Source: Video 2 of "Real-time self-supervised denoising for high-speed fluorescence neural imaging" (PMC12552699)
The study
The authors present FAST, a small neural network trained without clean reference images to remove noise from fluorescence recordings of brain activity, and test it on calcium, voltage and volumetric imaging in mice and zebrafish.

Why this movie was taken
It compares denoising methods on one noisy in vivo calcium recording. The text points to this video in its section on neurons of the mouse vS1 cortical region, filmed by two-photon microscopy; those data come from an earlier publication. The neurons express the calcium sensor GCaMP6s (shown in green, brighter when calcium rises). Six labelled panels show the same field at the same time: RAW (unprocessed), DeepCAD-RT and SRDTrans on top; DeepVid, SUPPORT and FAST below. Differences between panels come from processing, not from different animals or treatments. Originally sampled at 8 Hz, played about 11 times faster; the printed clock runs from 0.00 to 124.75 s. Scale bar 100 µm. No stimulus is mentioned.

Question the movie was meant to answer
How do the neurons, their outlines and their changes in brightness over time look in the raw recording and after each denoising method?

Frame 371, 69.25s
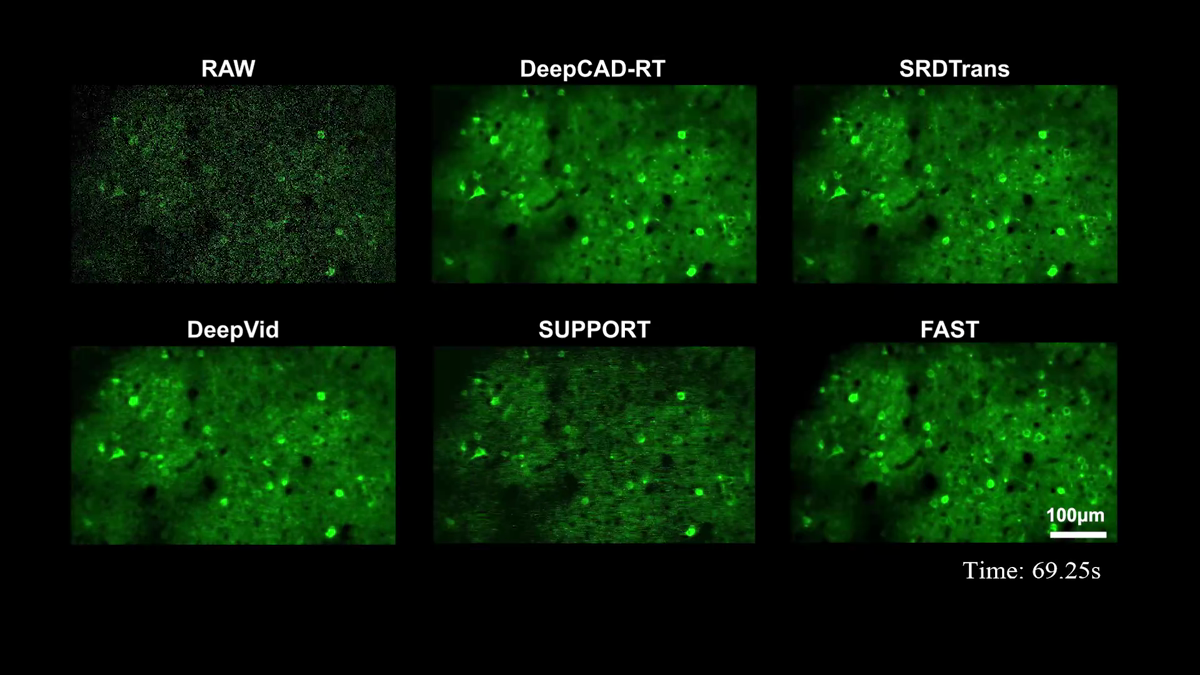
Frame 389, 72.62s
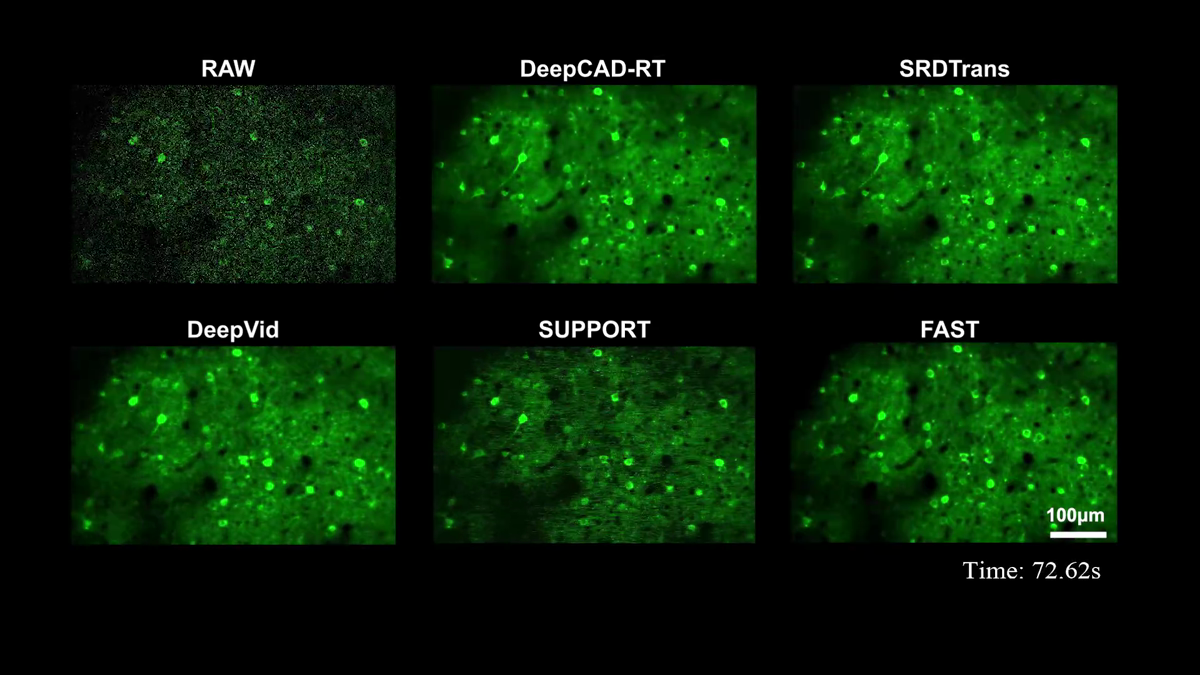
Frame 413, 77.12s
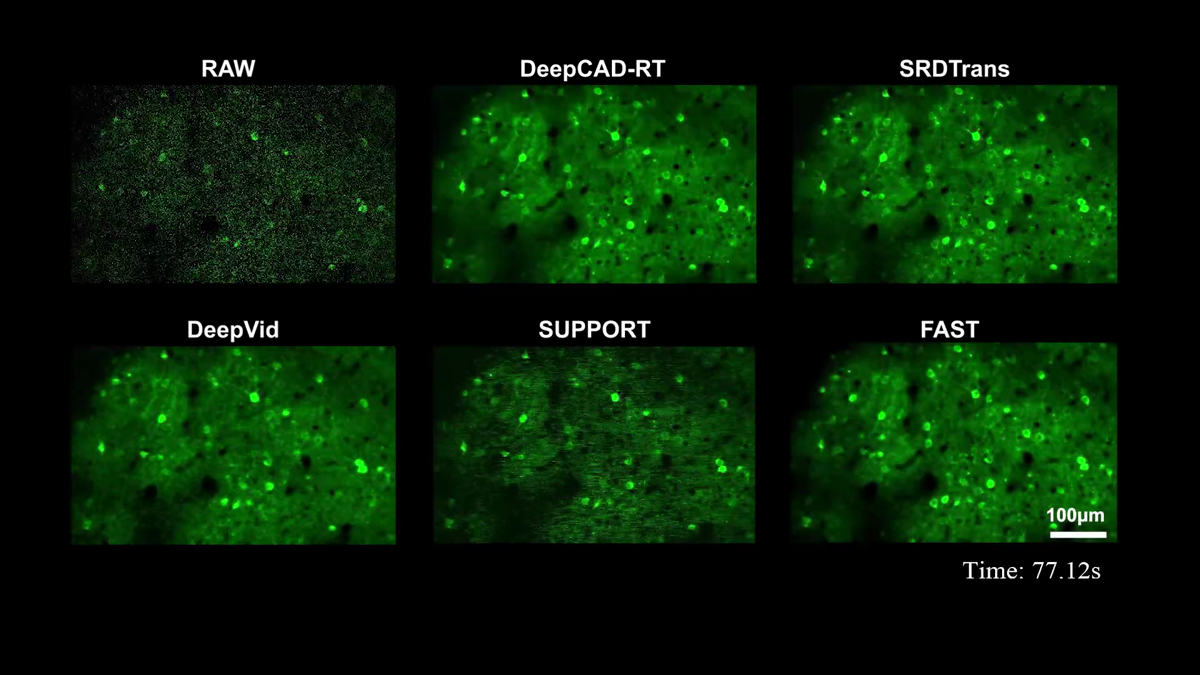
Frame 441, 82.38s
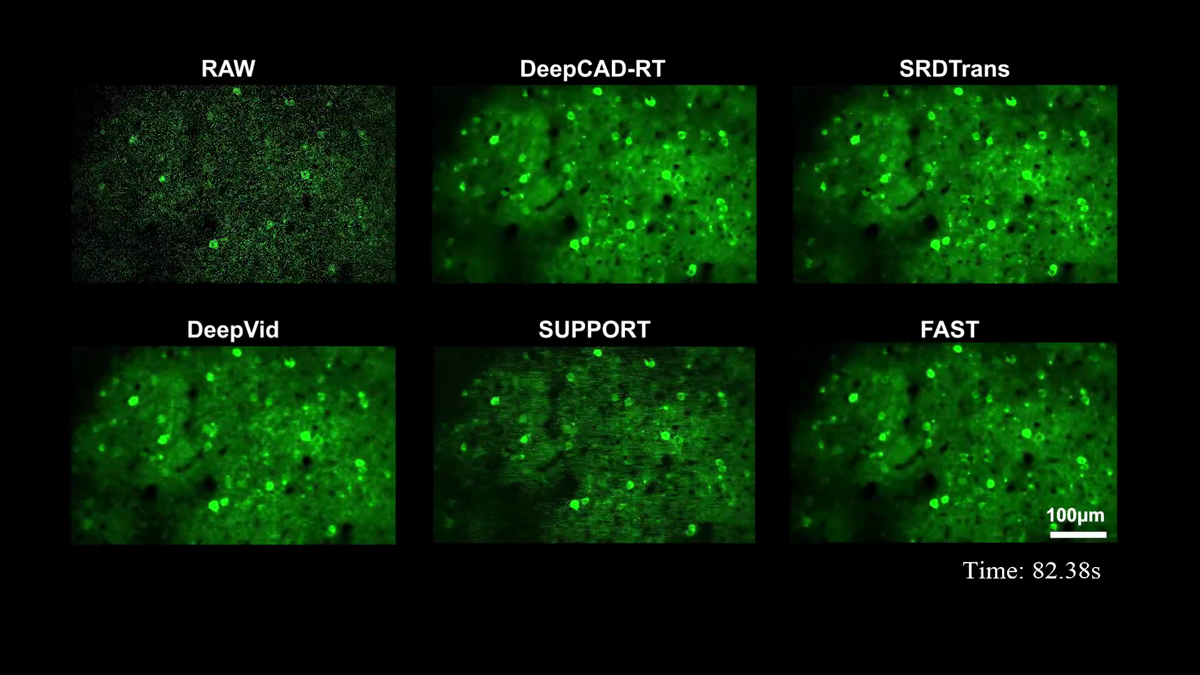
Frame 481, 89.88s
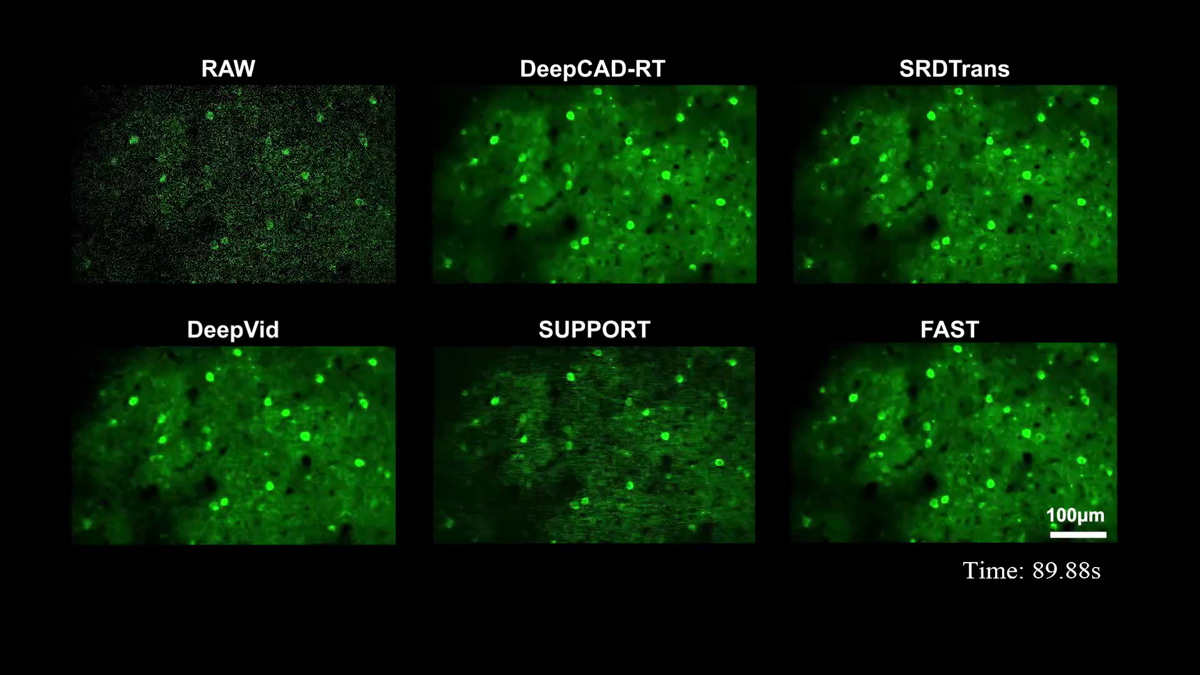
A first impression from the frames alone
The same neuron may lead the restart after the two deepest quiet periods, then stay active. Seen: a soma low on the right is bright at about 67 s (frame 362), when neuropil and almost all other somata are near their minimum. It stays bright to about 72.6 s. A soma at what looks like the same place turns on within about a second near 102 s, just after the second collapse, and is visible in many later frames to about 121 s. It is not evident in the sampled frames of the first 60 s or after the 47 s lull. Inference: this could be a cell type tuned to the quiet-to-active transition, with an early or low-threshold response to returning drive, or chance in a sparse network. The notes describe both events but do not link them as one cell. With two events, the evidence is suggestive only.

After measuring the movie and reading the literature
One neuron switches on while neighbours are quiet
In a two-minute recording of mouse whisker cortex, one silent nerve cell lit up before local activity had recovered in three of six lulls, but with four bursts from one cell this is not distinguishable from chance.

Does one neuron in mouse whisker cortex announce the return of activity after lulls? The tests do not establish it. The cell starts in three of six deep lulls, and that preference does not survive correction for having picked it from 56 active cells. I used the RAW panel, because the denoised panels saturate or smear time.

What is seen is solid. The two bright somata the reader linked are one cell: its RAW footprint in four bouts correlates at 0.95-0.97 and the field does not drift. It is silent for 65 s, switches on at 66.3 s, fades by about 80 s, and returns at 102.3, 108.3 and about 117 s. It is intermittent, not continuously active. RAW neuropil falls from about 37 to 28-29 at 47, 66 and 101 s, and less at 36, 108 and 114 s.

In three lulls the cell starts before neuropil half-recovery, by about 2.2, 0.4 and 1.5 s. In the first it is the only strongly elevated cell of 157 ROIs, and a restart cohort follows at 68-69 s. But it ignores the lulls at 36, 47 and 114 s, and one of its four onsets falls in ordinary activity.

Two statistics were tried. For neuropil level at onset, its own p is 0.006 and the corrected value 0.28-0.29. For onsets between lull minimum and half-recovery, its own p is 0.009-0.015 and the corrected value 0.10-0.23; another cell, ROI 61, also scores three. Four onsets give little power, so a real preference is not excluded either.

One measurement weakens confidence in the first event. Neuropil texture at 66-68 s is the most unusual in the movie, even far from the cell, and thinning ordinary frames did not reproduce it. Lost activity in processes or a small focus shift could cause this. Texture is ordinary when the cell fires at 108 and 117 s, and vessel contrast hardly changes, so focus does not explain the cell as a whole.

The best reading, which is inference, is a sparse neuron with its own drive. The next is a cell tuned opposite to most, as described in barrel cortex; burst leaders are known from cultures. Cause, cell type and behaviour are untested. The paper uses this recording for denoising and segmentation; the figure of this experiment, Fig. 2, shows no traces. The longer Neurofinder recording would settle it.

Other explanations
(a) Cell with opposite behavioural or touch tuning: about 20%. For: trace correlation with neuropil -0.24, second most negative of 56; such minorities are published. Against: silent in 3 of 6 lulls. Needs whisking or running records, which do not exist here. 
(b) Dedicated quiet-to-active leader: about 5%. For: precedes half-recovery 3 times. Against: 3 misses, variable leads, ROI 61 equals its hit count, corrected p 0.10-0.29. 
(c) Interneuron active in quiet states: about 5%. Superficial SST cells hyperpolarise at whisking onset. No identity marker. 
(d) Artefact: about 8%, mainly a small axial focus shift. Measurement in its favour: high-pass neuropil texture at 66.3-68.3 s is the least like the reference of all windows (0.47; median 0.67), binomial thinning of ordinary frames did not reproduce this, and it holds more than 40 px from the cell. Against: texture is ordinary at 72.5 s while the cell still decays, and at 108.3 and 117.5 s when it fires; the soma shape is unchanged; lateral shift at most 0.15 px and vessel/neuropil ratio 0.47-0.48 in lulls vs 0.45-0.46. The texture change may simply reflect lost activity in processes. Denoiser invention is excluded by RAW. Per-frame gain is unlikely: the dip starts about 61.5 s, before the cell, and the RAW log variance-mean slope is 1.18 (1.33 across space; 2 for pure gain; approximate because of clipping and compression).

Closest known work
Nearest: PMC6565743 (opened by passages): two-photon imaging in running mice; running raises activity in most barrel cortex neurons and lowers it in some. Same: a minority moving against the population. Differs: behaviour measured, no analysis of who fires first after a lull. PMC4764557 (opened by passages): L2/3 GCaMP6s at 7.1 Hz in wall-tracking mice; some ROIs increase with wall distance and some units fall with speed; that our recording comes from related work is a guess. PMC3704672 (opened): 'major burst leader' neurons in cultured networks; same idea, but culture and fast network bursts. PMC10263341 (opened by passages): superficial SST cells hyperpolarise at whisking onset. PMC11934222 (opened by passages): frontal cortex in sleep; cites certain neurons firing earlier in UP states and DOWN-state spiking. PMC5444901 (abstract only): PV and SST cells control up/down transitions. Left as new: only the description of one cell starting in 3 of 6 seconds-long lulls, not established as a rule.

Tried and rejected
Two different cells: rejected. Denoiser invention: rejected, events are in RAW. Lateral motion: rejected. Display gain: no support. Focus shift: not needed for the 108 and 117 s bouts but not strictly excluded at 66 s, where neuropil texture is the most unusual of the movie. My earlier statement that trough texture matched an ordinary window held for 62-66 s only and is withdrawn for 66-68 s. Preference for lulls: nominal p 0.006-0.015, corrected p 0.10-0.29 under two statistics. Positive control: the same detector finds the obvious restart cohort at 68-69 s, so the target's silence in three lulls is informative. Could not be run: the 8000-frame recording, behaviour, cell identity.

